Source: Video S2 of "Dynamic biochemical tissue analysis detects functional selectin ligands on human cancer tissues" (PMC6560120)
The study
The authors perfuse microspheres coated with a selectin, an antibody or a control protein ("probes") over fixed, deparaffinized human tissue sections in a parallel plate flow chamber, to test for molecules that can bind the coating under flow.

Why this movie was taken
It belongs to the control experiments for P-selectin probes on a colon signet ring cell carcinoma section from a 22-year-old patient. The probes are most likely coated with human IgG (negative control). The supplement is inconsistent: its other listing describes Video S2 as P-selectin probes with 10 mM EDTA (removes calcium) added at 15 seconds, so the coating is not certain. Single panel, transmitted light, no fluorescent marker. Probes are polystyrene spheres of about 10 µm and appear as black circles; the grey background is the tissue. For this figure, probes were perfused at 250,000 per mL and 0.50 dyne/cm² wall shear stress. Video for adhesion counts was captured at 10 frames per second; the time between the frames here is not stated. No scale bar or clock.

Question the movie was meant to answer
How do the probes behave at the tissue surface under flow, and does this change during the recording?

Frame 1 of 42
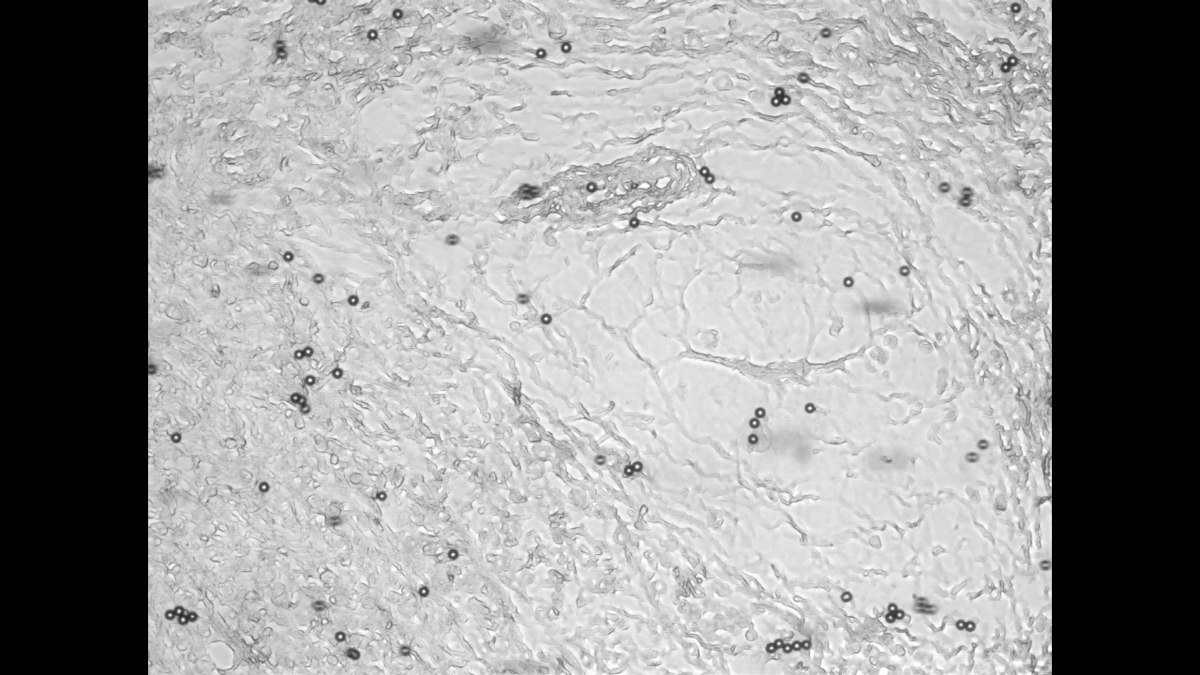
The tissue here is a fixed, dewaxed slice of colon signet ring cell carcinoma: nothing in it is alive, but surface glycans and mucins that survive processing can still serve as ligands. Wavy fibres and small cell outlines suggest fibrous stroma with scattered cells. The pale area crossed by thin septa may be a mucin pool or loose tissue, and the compact, holed structure beside it a small vessel or gland; without a stain, these identities are guesses.

In the body, P-selectin on activated endothelium and platelets captures leukocytes through calcium-dependent bonds to sialylated, fucosylated ligands. Fast bond formation and breakage lets cells roll; tumour cells carrying such ligands may exploit this. Here the arrangement is inverted, with the coated bead passing over the ligand. IgG beads should show only nonspecific contact, whereas P-selectin beads should let go once EDTA removes calcium.

Flow is already carrying probes past the section. Many beads, single or in small groups, are crisp rings near the tissue plane, so they are stationary or slow. Others are doubled, as expected if they moved during image capture, and diffuse smears are probably faster beads higher in the stream. One frame cannot separate binding from settling or slow drift, so adhesion remains untested.

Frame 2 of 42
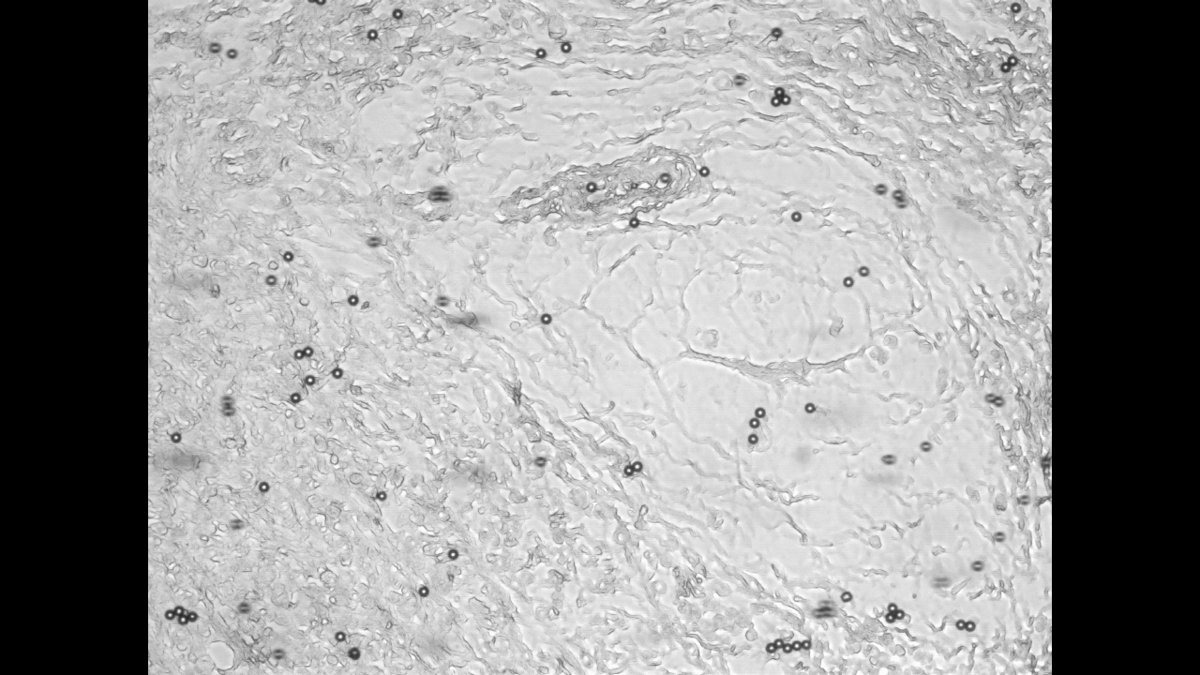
The tissue is holding one set of probes against the flow while another keeps travelling. Roughly 50 beads, singly and in clusters, keep their positions over both dense stroma and the pale area, while their neighbours all move the same way by about 4 to 10 bead diameters. A merely settled bead should creep or roll under this shear, so these beads are at least briefly held, by bonds, nonspecific contact or trapping in the rough section. That fits P-selectin still supplied with calcium, but sticky IgG beads could look the same.

The travelling beads probably differ in speed because fluid moves faster farther from the wall. The bead paired with a stationary partner beside the compact structure has moved on, while the partner stays; it may have been released or merely passing.

The doubled beads did move, but some crisp ones did too, so sharpness alone was a poor sign of arrest.

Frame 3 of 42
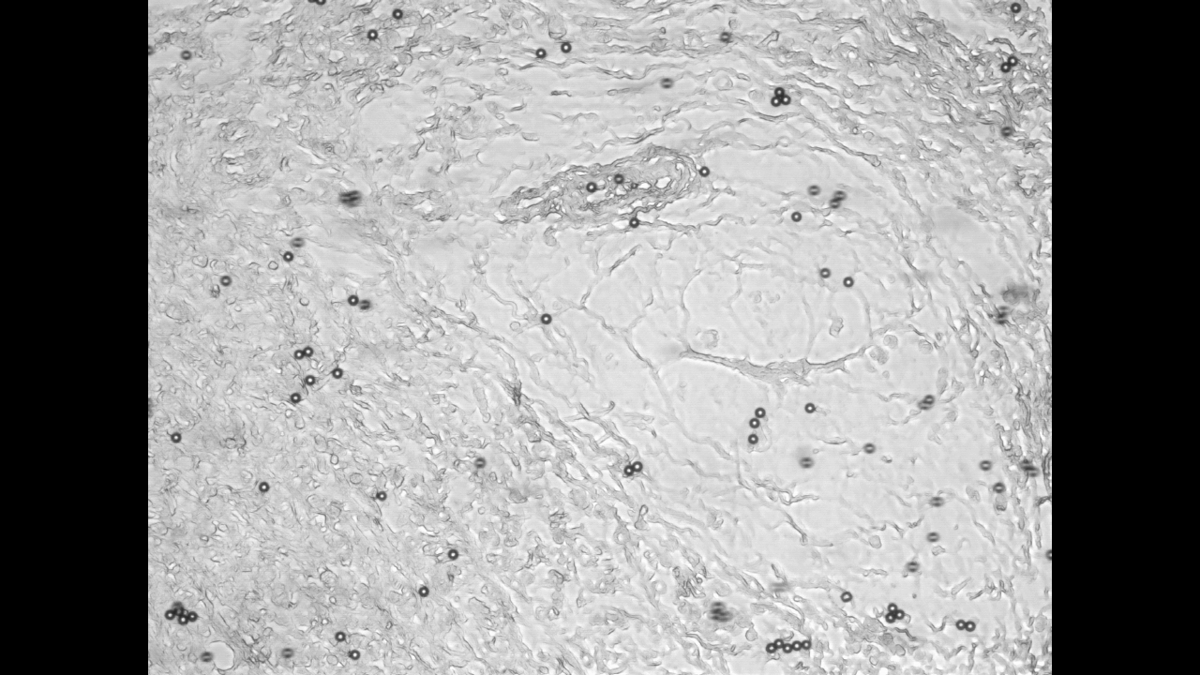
The tissue's held and travelling probes remain two separate populations. The roughly 50 arrested beads keep their places over both stroma and the pale area, with no clear release, and none of the travellers I can follow has stopped. Most passing beads advance about 4 to 9 bead diameters and small clumps up to about 10, so the arrested beads are resisting continued flow.

Encounters so far do not become captures. A traveller that overlapped a held bead in the lower stroma has moved on, leaving its neighbour in place, and the bead next to a stationary one in the pale area has slid past it. Another now overlaps the held cluster beside the outflow edge, but one frame cannot show whether it will stay.

New capture is therefore rare, and the held beads probably settled or attached before recording. Their firm arrest without visible rolling fits nonspecific sticking or trapping, but multiple P-selectin bonds could also hold them over so short an interval. Nothing yet resembles EDTA-driven release.

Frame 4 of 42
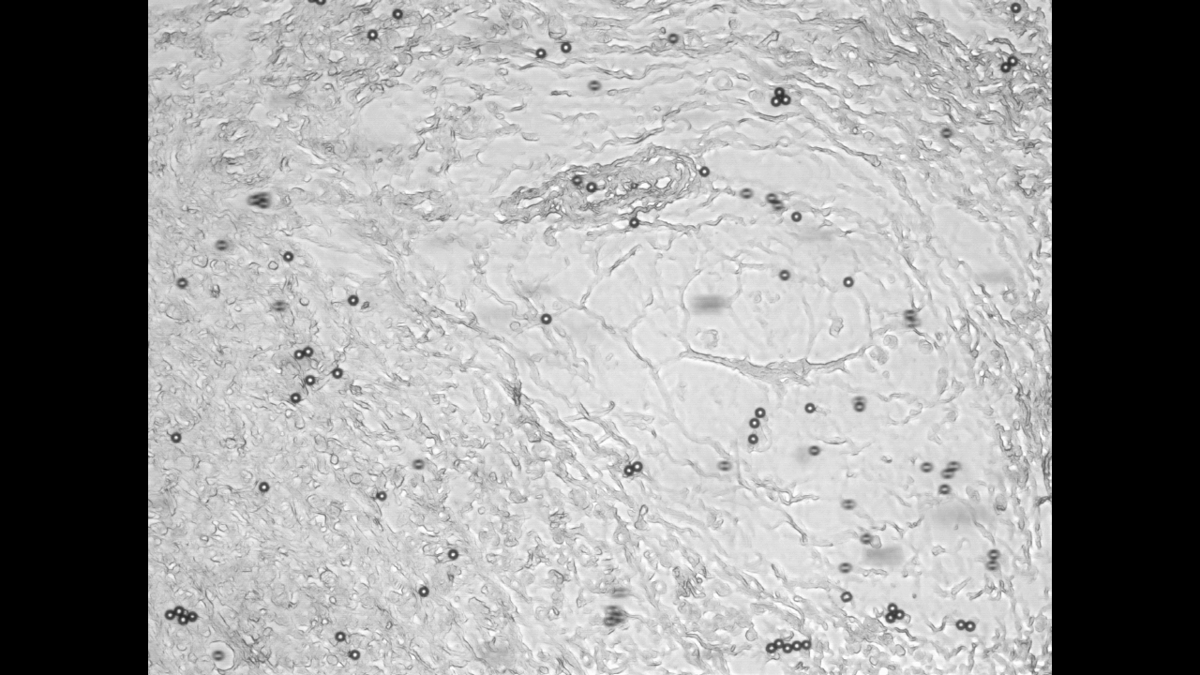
The surface is still not recruiting probes from the stream. The traveller that overlapped the held cluster beside the outflow edge has gone, leaving the cluster intact, and the one touching a single arrested bead in the left stroma has swept about 8 bead diameters past it. Even close contact with held beads therefore neither stops a probe nor knocks its neighbour loose, and all of the roughly 50 arrested beads remain.

The speeds say more. Even the slowest travellers, including one crossing the compact vessel- or gland-like structure, advance about 4 diameters, while clumps cover up to 10; I see no bead creeping between these and the arrested set. Selectin rolling should fill that gap, since bonds that form and break let a bead inch along. The two-state pattern probably means unbound passage plus firm, nonspecific holding, which favours the IgG control. It does not exclude P-selectin on beads fixed by many bonds before recording began.

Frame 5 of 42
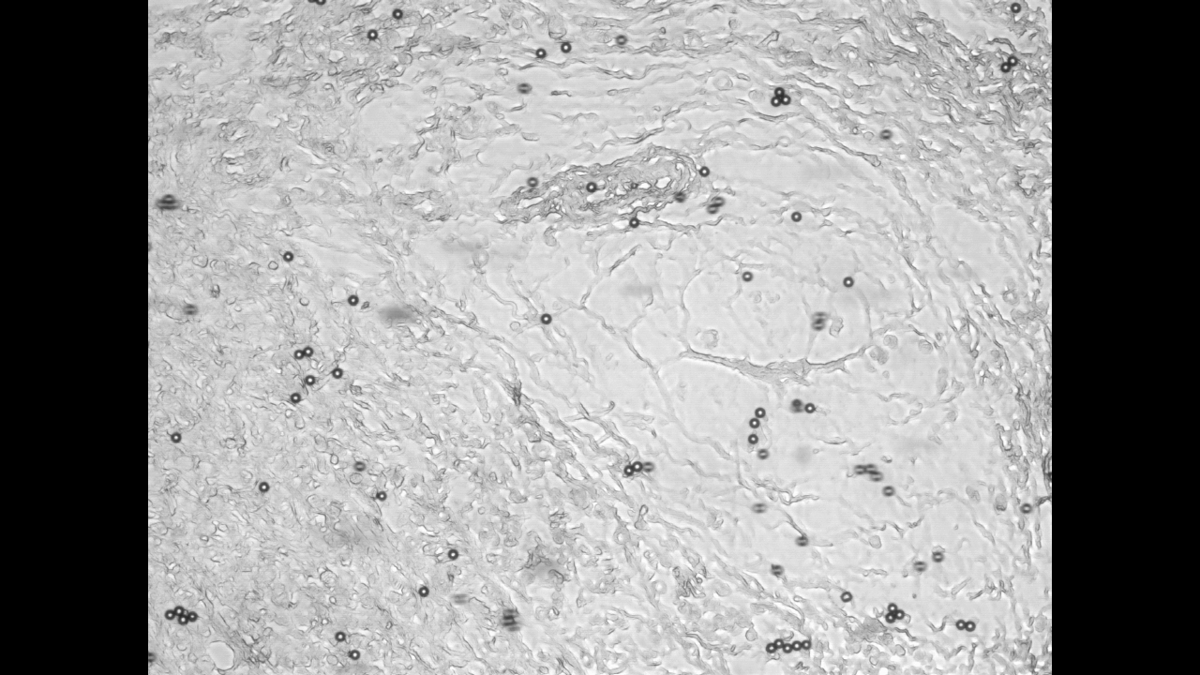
The surface still holds its existing probes while the stream runs over them: I see no release among the arrested beads, and flow has not visibly weakened. Three travellers now lie against or beside held beads: one at the pair on the stromal margin, one below the short column in the pale area, and one by the single bead nearby. They arrived at ordinary speed, about 5 to 8 diameters over the interval, so contact alone is not yet capture.

Two beads that came in stacked at the upstream side of the pale area have drawn apart, one advancing about 7 diameters and the other 5 to 6. They were evidently not stuck together, and probably rode at slightly different heights in the shear. Elsewhere a faster pair has caught up with a single bead, so some travelling clumps may be chance overlaps.

The slowest traveller, over the septa, still covers nearly 4 diameters, probably skimming the tissue unbound, though brief bonds could also slow it. No EDTA-like release is visible.

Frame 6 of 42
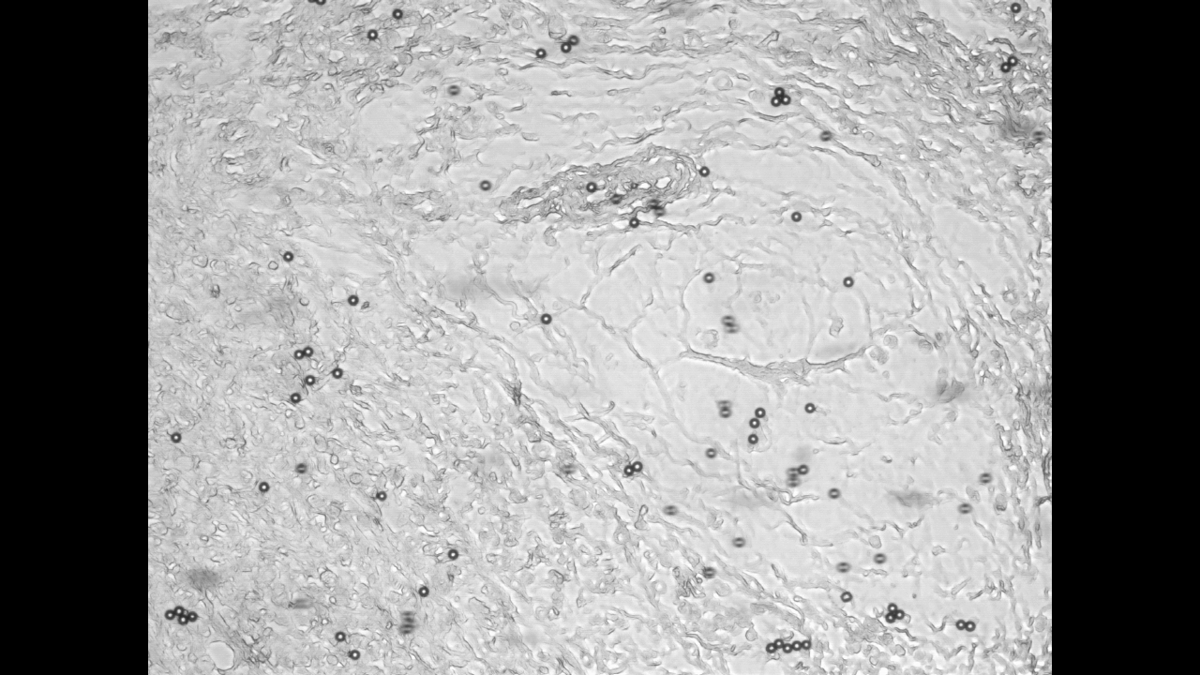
The three close contacts seen last time have all ended without capture, so the held probes are not acting as nucleation sites for passing ones. The traveller against the pair on the stromal margin is now about 8 bead diameters downstream, and those beside the short column and the single bead in the pale area have gone 5 and 7. The held beads they passed did not shift, and I see no release elsewhere.

A new contact has formed in the upper stroma, where a probe arriving at about 5 diameters per interval now lies against a held bead on its upstream side. It looks sharper than most travellers, making it the best candidate for capture so far, but it must stay put to count.

The three-bead group in the pale area is an overtaking, not a joined clump. The pair advanced about 8 diameters and the single it had caught only 5 to 6, so the pair has gone from the upstream to the downstream side of the single, probably because it rides higher in the shear. Speeds still span about 4 to 10 diameters, with no rolling and no EDTA-like release.

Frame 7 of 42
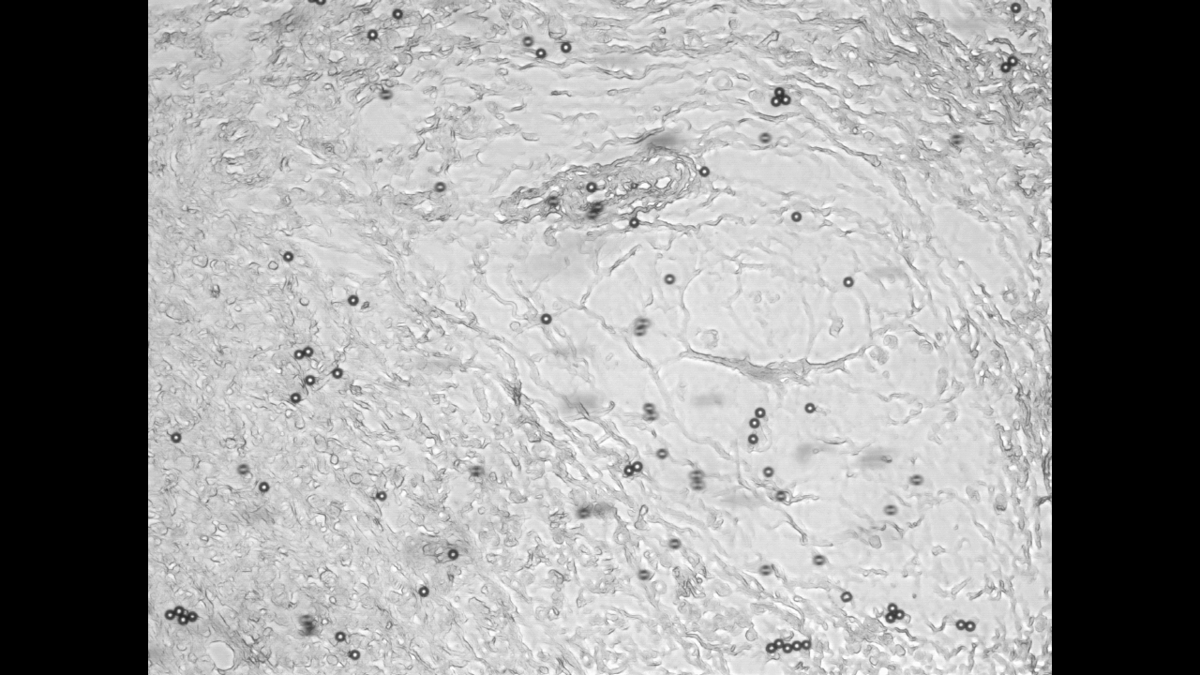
The best candidate for capture has failed. The probe that met the held bead in the upper stroma is now about 4 bead diameters downstream, past both of its stationary neighbours, which did not move. Its sharp outline therefore reflected slow travel, not arrest. All the held beads I can follow remain.

The overtaking in the pale area has ended, and both parties changed speed. The pair moved nearly 10 diameters, up from about 8, and the single only 3 to 4, down from 5 to 6, so they were not bound. Opposite changes suggest that the pair rode up over the single into faster fluid and pushed it closer to the tissue, where it skims more slowly; a brief bond on the single could also brake it. Another travelling pair nearby changed its tilt as it moved, consistent with tumbling.

That lagging bead is now among the slowest travellers, with another crossing the septa, but neither stopped. Another traveller now overlies a fibre tip, so mechanical snagging is possible there. Firm holding alongside unbound passage still suits nonspecific adhesion, with no EDTA-like release.

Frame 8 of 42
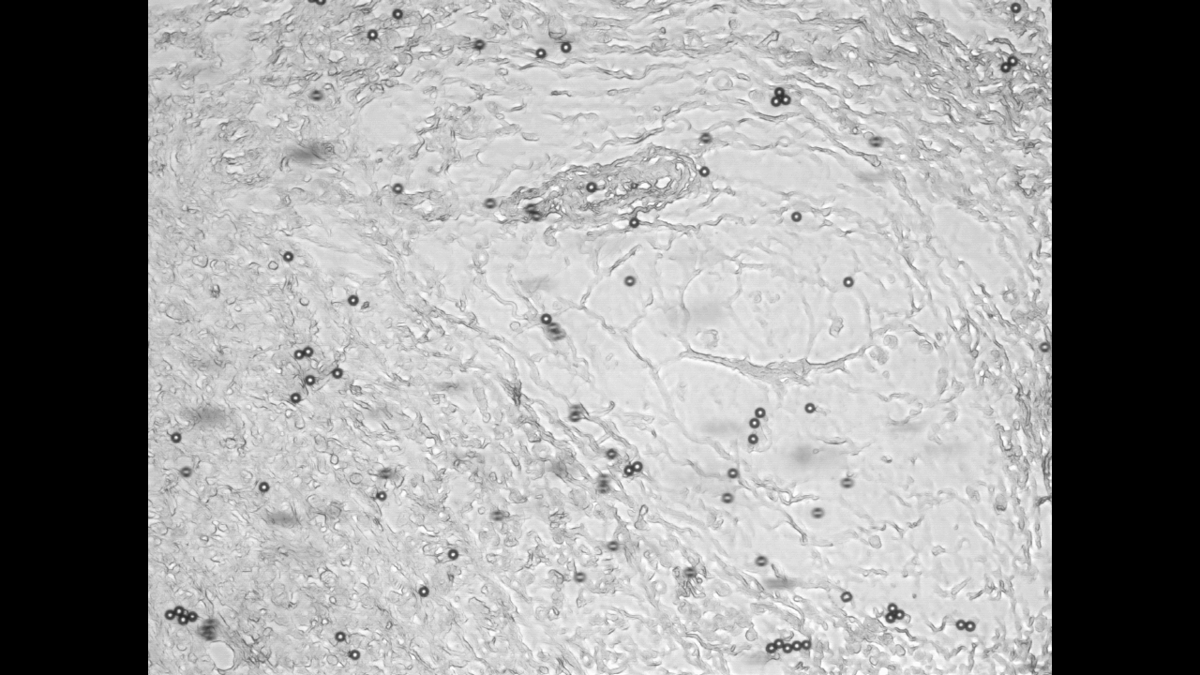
The tissue still fails to catch passing probes, and the fibre that looked like a possible snag did not hold one: the bead over its tip has gone on by about 5 bead diameters. Mechanical trapping there is therefore not supported.

The lagging bead in the pale area again moved only 3 to 4 diameters, while the pair that had passed over it covered about 9 and drew farther ahead. The bead crossing the septa also kept a slow pace, near 4. Steady slow travel suggests that both skim the surface unbound; short bonds could be averaged out between frames, but neither bead paused visibly.

Two new contacts deserve a check: one clump has reached the held bead at the downstream edge of the pale area, and another the held cluster near the outflow edge. Both arrived fast, at roughly 8 to 9 diameters, so they are probably passing. The held beads remain, with no EDTA-like release.

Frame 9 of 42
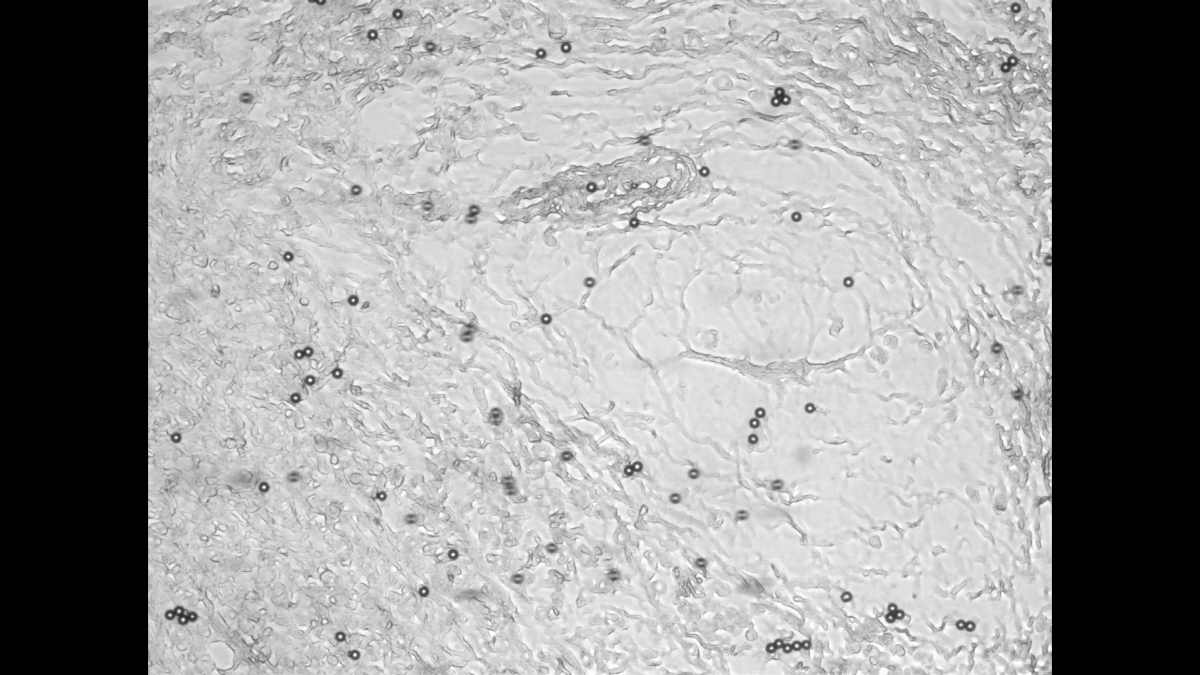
Both contacts flagged last time have ended without capture, so the tissue still stops none of the probes I can follow. The clump touching the held bead at the downstream edge of the pale area is now 8 to 9 bead diameters beyond it, and the one at the cluster near the outflow edge has gone, leaving every held bead in place.

The slow travellers now give a useful comparison between tissue types. The lagging bead and the one over the septa, both in the pale area, moved about 4 diameters, but so did a bead leaving the stromal margin pair and another in the upper stroma. Ligand-dependent braking might be expected to differ between these surfaces; similar speeds instead suggest beads skimming at a similar height, unbound, though uniform weak nonspecific drag is possible.

Two travelling clumps changed tilt, again consistent with tumbling. The lagging bead is now heading for the held stromal pair, a slow approach that tests capture better than the fast clumps did. No EDTA-like release is visible.

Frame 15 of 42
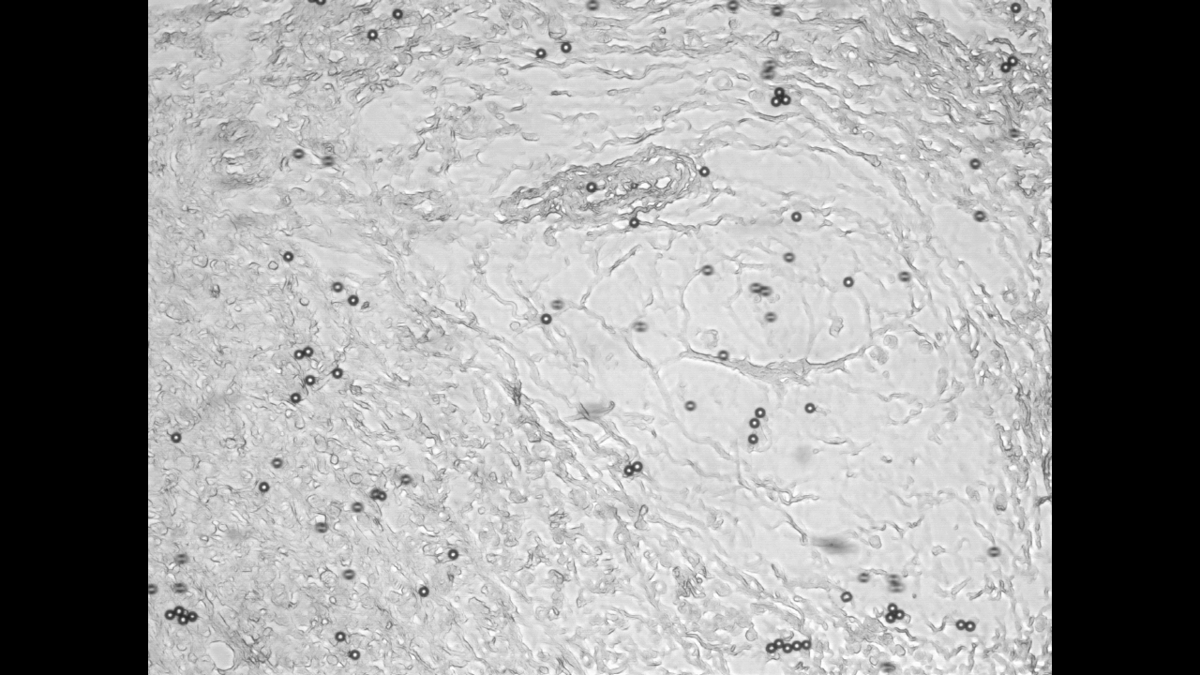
The tissue still keeps its arrested probes and lets the rest go by, and the slow approach flagged last time also failed: the bead reached the held pair on the stromal margin, then travelled on.

The passing probes also keep their pace. A three-bead clump brushed the held group in the left stroma, yet advanced about 8 bead diameters per frame before, during and after. A single bead moved steadily at about 4 diameters per frame from near the septa to a held stromal bead, which it has just passed. Another crossed the thick septum without pausing. Selectin bonds usually make bead motion stop-and-go (PMC2787012), so this regularity suggests unbound skimming, although bonds much briefer than a frame could be missed.

Every arrested bead I can follow remains, and traveller speeds have shifted by only a few per cent, so flow is nearly steady and nothing resembles EDTA-driven release. Two new contacts, at a single held bead in the lower stroma and another at the stromal margin, remain untested.

